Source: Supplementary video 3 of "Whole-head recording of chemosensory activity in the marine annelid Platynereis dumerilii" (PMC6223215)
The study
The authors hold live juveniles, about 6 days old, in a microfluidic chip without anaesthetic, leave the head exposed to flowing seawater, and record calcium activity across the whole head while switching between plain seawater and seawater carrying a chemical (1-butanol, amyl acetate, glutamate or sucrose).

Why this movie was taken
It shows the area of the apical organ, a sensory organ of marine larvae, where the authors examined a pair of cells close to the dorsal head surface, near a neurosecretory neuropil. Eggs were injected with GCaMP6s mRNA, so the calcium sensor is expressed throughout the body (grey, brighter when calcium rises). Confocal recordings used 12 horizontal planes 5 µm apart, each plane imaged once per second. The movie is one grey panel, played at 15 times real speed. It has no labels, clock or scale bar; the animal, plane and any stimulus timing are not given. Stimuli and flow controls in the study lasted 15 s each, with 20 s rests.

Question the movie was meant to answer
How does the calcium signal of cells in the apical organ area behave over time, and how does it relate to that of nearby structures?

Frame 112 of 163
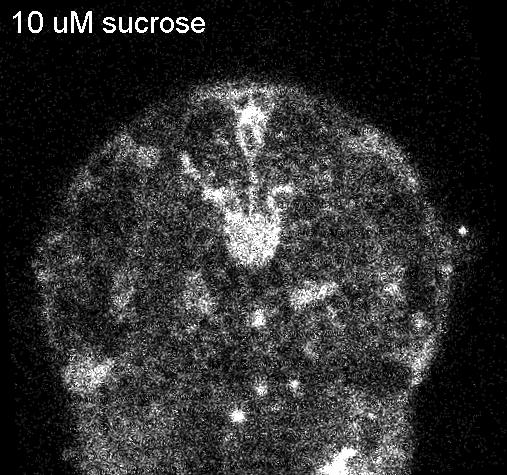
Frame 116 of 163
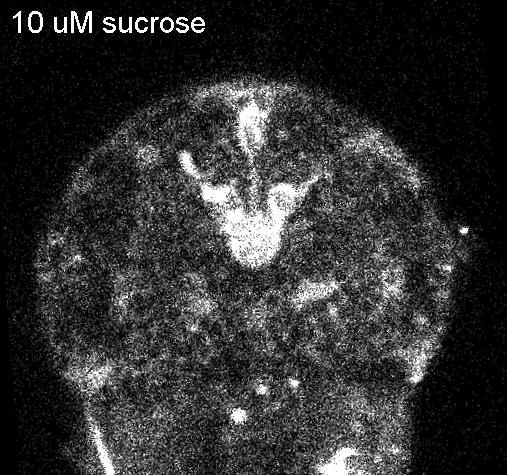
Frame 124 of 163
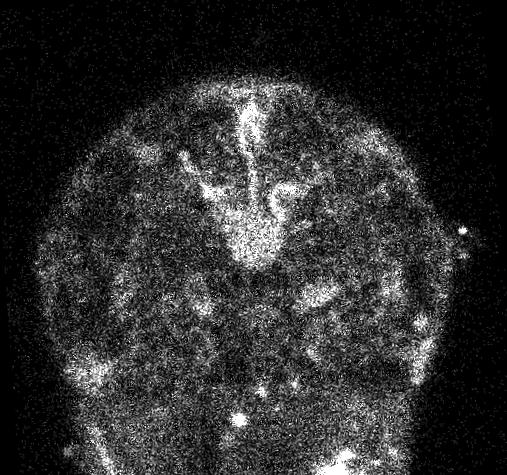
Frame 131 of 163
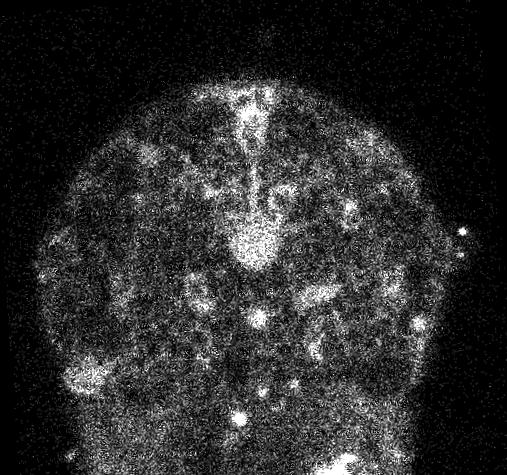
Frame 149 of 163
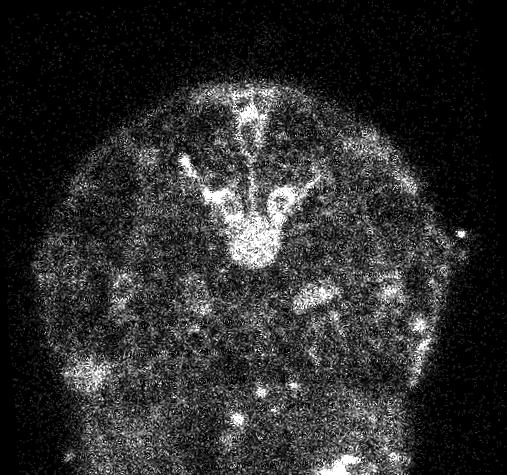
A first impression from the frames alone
Midline body brightens without the pair, mainly in its posterior core, suggesting neuropil compartments. Seen: at 130-131 the rounded posterior part of the body is bright while both somata and processes are dim or fading and the anterior shoulders are weak. It brightens alone again near 136-137 and still looks compact at 139. In pair bouts (38-47, 116) the signal fills the shoulders and merges with the somata. Inference: the body may hold at least two input compartments, an anterior one carrying the pair's neurites and a posterior one fed by other neurons, or the pair's endings may be locally excited without somatic spiking.

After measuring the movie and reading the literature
Brain hormone-release area flickers without its cell pair
In one young marine worm, the midline tangle of hormone-releasing nerve endings brightened briefly on two occasions while the two flask-shaped cells that usually brighten with it were fading or at rest, but the whole tangle brightened rather than a separate rear part.

What could not be tested comes first: the movie holds one plane of one animal, every cell carries the sensor, and the paper's other two movies show other planes. The source cells and repetition across animals are therefore open.

The movie shows a pair of flask-shaped apical organ cells and, between and behind them, a rounded midline body that the paper labels the neurosecretory neuropil. The first reader saw the body brighten without the pair at 129-140, mainly at its rear, and suggested two compartments.

The first half holds. Of 11 body peaks, 2 (frames 130 and 137) have no matching pair peak. At 130-131 the body rose 11-18% while the left soma and process fell; at 137-138 it rose 24% while somata gained 7-10%. In a pair bout somata gain 61-92% and the rear of the body 29%. Across 24 choices of region, registration and pair model, frame 137 stays unexplained in 24 and frame 130 in 23. Frame 131 does so in only 12, and event 1 rides on a decaying bout, so event 2 is the cleaner one, although it has a small pair rise. Frame 74 also stands out in 24 of 24, as a two-frame lead in one of four bouts.

The second half does not hold. The second event is flat from front to rear, and both halves share their pair-independent signal, r = 0.81. Both events have a weak rear bias (front/rear 0.74, 0.83), but frame 74 has the opposite. What stays dim is the shoulders, which follow the somata and are most simply the pair's own neurites. The contrast is neuropil against pair.

The likely biology is ordinary. EM of the 3-day larva shows 70 sensory neurons and 8 interneurons projecting into this plexus. Local activity in the pair's own endings, or light from the main neuropil directly below, cannot be excluded. A flashing spot near the dorsal ciliated pit correlated with the residual (0.39), but its six onsets were not followed by a body rise beyond chance, p = 0.17.

The paper calls cells and neuropil synchronous. Yet its Figure 5a trace for animal #40, this animal, contains both small neuropil peaks while the cell traces decline or stay flat, and its correlations of about 0.5-0.85 leave room for them. The events are plotted but not described: a modest exception to the stated synchrony.

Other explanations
1. Endings of the same pair locally active without somatic calcium: about 20%. For: pair and neuropil are tightly coupled (r = 0.83) and at 74 the body leads. Against: left process and left soma were falling in event 1. Needs sparse labelling.
2. Weak pair activity, with somata too slow or dim to show it: about 10%. For: event 2 somata +7 to +10%, shoulders about +20%. Against: soma/rear ratio 0.16-0.20 in events, 1.6-1.85 in bouts; a curved and lagged pair model still leaves 137 in 24 of 24 variants.
3. Light from the main neuropil, which lies directly below and is continuous with the neurosecretory one (figure S2H1): about 5%. Against: the rise has the outline of the round body and tissue beside and behind it changes by 4 levels or less in event 2; the region behind does rise 9 levels in event 1. Untested without deeper planes.
4. Two compartments, front for the pair and rear for others (first reader's main inference): about 5%. For: weak rear bias in both events. Against: flat midline profile and residual correlation 0.81. Dim shoulders are most simply the pair's own neurites and somata (r = 0.78-0.93 with somata).
5. Focus, motion, saturation or noise: about 5%.
6. Drive from the spot near the dorsal ciliated pit, flashing at 129: not supported. Residual correlation 0.39, shift test p = 0.007, but it was picked after a whole-field search; the onset test over six flashes gives p = 0.17 and event 2 has no new flash.

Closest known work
PMC6223215 (source, opened): same animal and trace, called synchronous; exceptions not discussed. PMC5747525 (opened) is the nearest other paper: EM of the 3-day larva shows 78 neurons projecting to this plexus, left-right pairs projecting to similar areas with fine-scale organisation. Same: anatomy that predicts neuropil activity not owned by one pair. Differs: no calcium recording of the plexus apart from its cells in the passages read. What is left as new: two described, measured neuropil transients without the pair, in one 6-day animal. PMC5519560 (abstract only): mouse cortical neuropil is more reliable than nearby somata; general kind. PMC6617802 (abstract only): review of neuronal sub-compartments. PMC6019069 and PMC11412693 (abstracts only): Platynereis ciliary photoreceptors; not neuropil-only events.

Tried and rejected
Front-rear split: no stable bias. NMF with 2-4 components: one emphasises the rear rim, which favours compartments, but that rim loses signal by tissue shift in the 117-119 bout, so I do not rely on it. Driver search: best match near the dorsal ciliated pit; onset test p = 0.17. Anterior flask cell: residual correlation -0.18. Frame 112 stands above 2 SD without lags but vanishes with them, so I dropped it. Event 2 falls at the expected start of the unlabelled seawater pulse, event 1 does not; no stimulus claim.

